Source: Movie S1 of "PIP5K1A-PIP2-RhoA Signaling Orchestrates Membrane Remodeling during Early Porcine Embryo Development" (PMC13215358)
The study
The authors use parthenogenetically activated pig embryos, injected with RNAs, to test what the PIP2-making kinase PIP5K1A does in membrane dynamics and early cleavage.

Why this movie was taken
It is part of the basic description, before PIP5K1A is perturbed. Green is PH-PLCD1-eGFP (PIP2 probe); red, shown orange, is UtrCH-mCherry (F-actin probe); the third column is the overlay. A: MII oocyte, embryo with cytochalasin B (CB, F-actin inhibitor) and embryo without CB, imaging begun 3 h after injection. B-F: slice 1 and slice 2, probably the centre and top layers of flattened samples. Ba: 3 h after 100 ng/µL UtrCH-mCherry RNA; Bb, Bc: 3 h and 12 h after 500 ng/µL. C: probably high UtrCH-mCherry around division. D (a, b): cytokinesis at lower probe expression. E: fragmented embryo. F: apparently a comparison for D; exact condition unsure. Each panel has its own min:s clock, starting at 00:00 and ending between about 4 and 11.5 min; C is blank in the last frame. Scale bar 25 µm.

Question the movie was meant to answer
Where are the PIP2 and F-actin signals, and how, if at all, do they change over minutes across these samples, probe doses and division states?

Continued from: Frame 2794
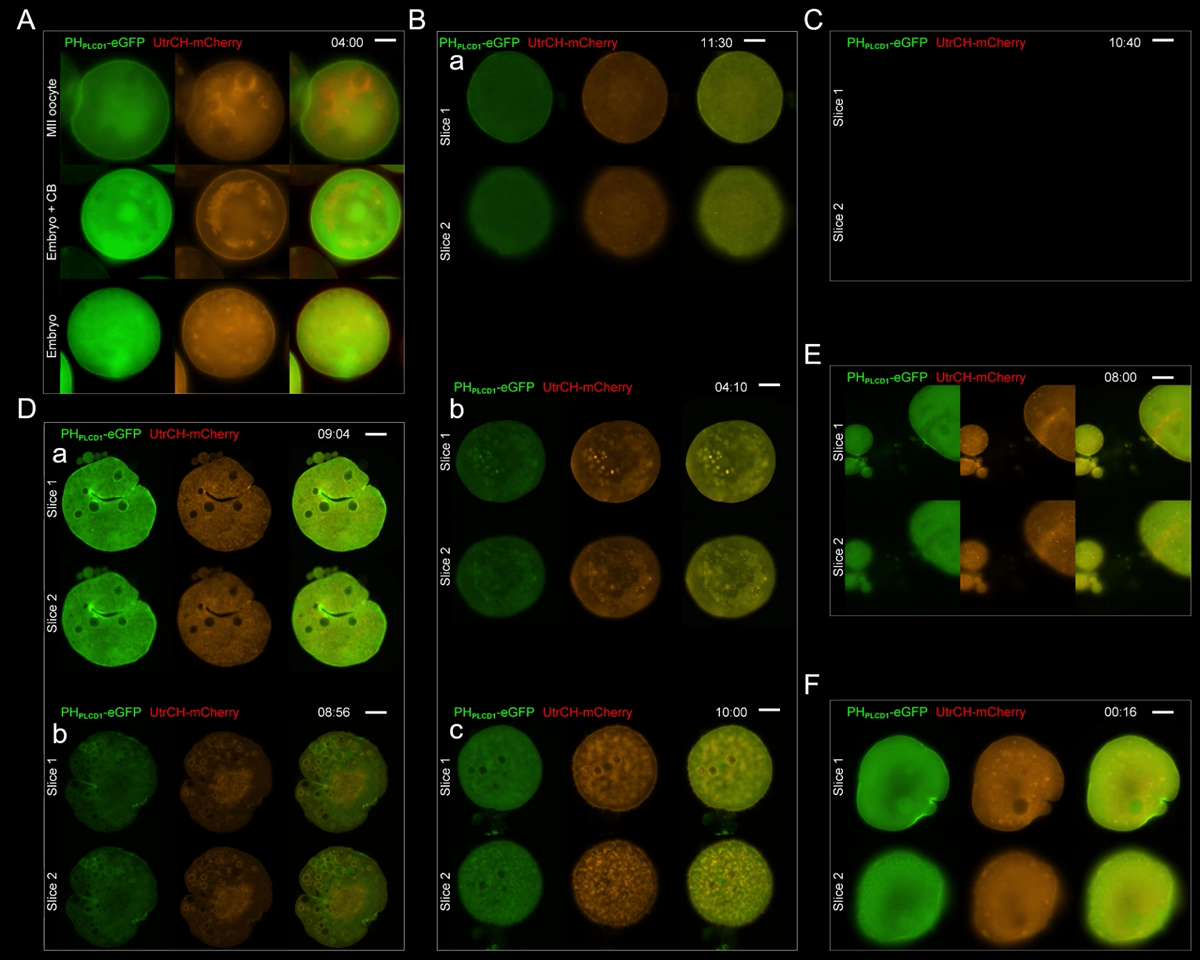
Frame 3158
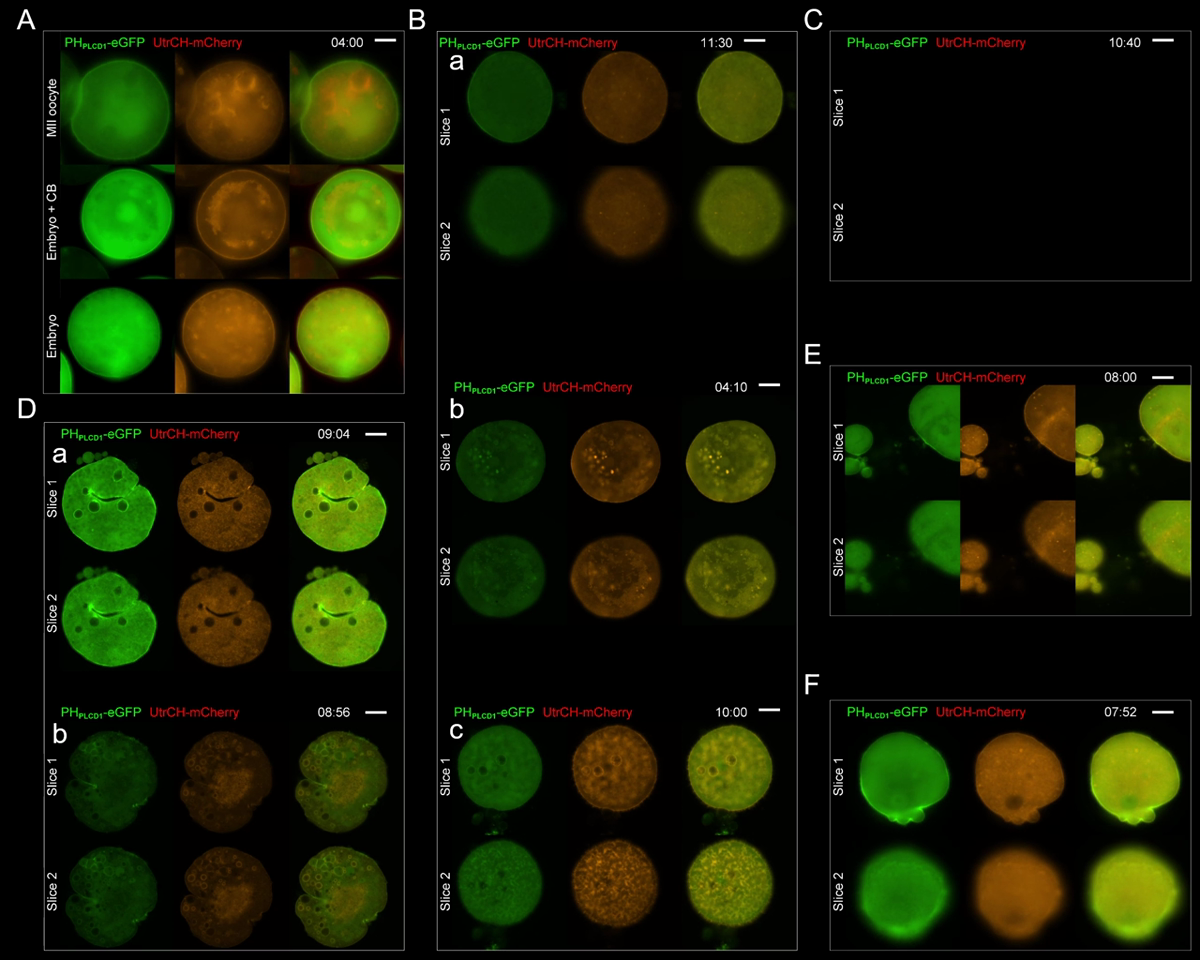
The embryo in F turns its one-sided fold into a cluster of small surface lobes rather than a furrow that crosses the cell. The original notch does not travel inward; it persists as the border between the cluster and the smooth body. The cortex next to it starts to bulge by about 01:20, several lobes stand out by 02:48, they project most around 04:08 to 05:20, and a more compact cluster remains at 07:52 beside an undivided body. The nucleus-like body shifts by only about 20 degrees around the embryo, so rotation alone is unlikely to explain the new lobes.

PH-PLCD1 brightens along the lobe bases until about 04:00 to 05:00 and stays high there, while UtrCH forms no matching band. Cytoplasm pushing out weakly anchored membrane would explain this, with stacked membrane folds adding to the PIP2 signal. UtrCH foci are sparser and weaker by the end, through dispersal, bleaching or focus.

The UtrCH-poor body persists, and PH-PLCD1 shows a small dark spot within it that could be a nucleolus. It is therefore probably a nucleus, which favours blebbing or fragmentation over cytokinesis, although UtrCH accumulates in interphase nuclei of zebrafish embryos [PMC10214854], so exclusion alone is not proof.

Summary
In these pig eggs and embryos, PIP2 in the plasma membrane probably helps hold and regulate the actin cortex, while actomyosin tension (inferred, since myosin is not labelled) deforms the surface. In A the broad patterns last to 04:00, although the MII oocyte is dented beside a neighbour. The low-dose embryo in Ba has only fine UtrCH puncta to 11:30. At 500 ng/µL, Bb deforms with persistent UtrCH foci by 04:10, and Bc coarsens into strands and patches, in the upper layer by 02:40 and the centre by about 05:00. C bends inward, most deeply from 04:30 to 06:00, then largely flattens undivided by 10:00 as foci accumulate. D(a) forms a cleft by 01:52 that advances about 50 µm; a bridge remains at 09:04. D(b) is drawn in at two opposite sites, with clefts still unjoined at 08:56. E's fragment narrows at its neck from the start, parts by 01:52 and breaks up by 08:00. F grows a cluster of small lobes beside its notch by 02:48, still there at 07:52.

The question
The movie answers this partly. PH-PLCD1 is mostly diffuse, with thin rims (A at 04:00, Ba at 11:30) and stronger signal at folds, junctions and vacuole-like inclusions. UtrCH marks the cortex, foci, vesicle rims, central cytoplasmic zones (D) and internal aggregates, including under CB. The probes overlap at the edge in C (01:50), the cleft in D(a) (01:52) and the junction in E (00:00), but separate when UtrCH fades from D(a)'s cleft (09:04) and at F's lobe bases. Round samples change less in shape than deforming ones, but Bc shows that a round embryo can reorganise its actin within minutes. Dose, age and division effects remain confounded by the few embryos shown, changing probe brightness, focus and stacked membranes; completed cytokinesis is not seen.

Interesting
First, F-actin in the 12 h embryo (Bc) coarsens during imaging. UtrCH may stabilise filaments, or light may stress the cell; a 12 h control in another movie of the study also gains a mesh-like texture, so normal remodelling is possible. I am confident of the clustering but not its cause; varying light dose and UtrCH dose separately, with phalloidin-stained uninjected controls, would test this.

Second, UtrCH in D(a) comes in stages: a tip focus that fades by 03:12, a band along the outer cleft around 04:00 to 05:00, and a patch ahead of the tip before 07:50, while PH-PLCD1 lines the advancing gap. Actin may start the cleft and membrane addition extend it. The staging appears in both layers; which probe leads at the start is uncertain. A general membrane marker would separate PIP2 enrichment from folding, and a fluid tracer would show whether the gap opens outside.

Third, F's round body excludes UtrCH but holds PH-PLCD1, contains a nucleolus-like spot, and remains while the surface lobes. It resembles bodies that the study's own knockdown movie calls nuclei, which would favour blebbing over cytokinesis, but UtrCH exclusion alone is not proof, since UtrCH enters zebrafish nuclei [PMC10214854]. A DNA dye, a lamin marker and eGFP alone would identify it and show whether probe entry reflects PIP2.

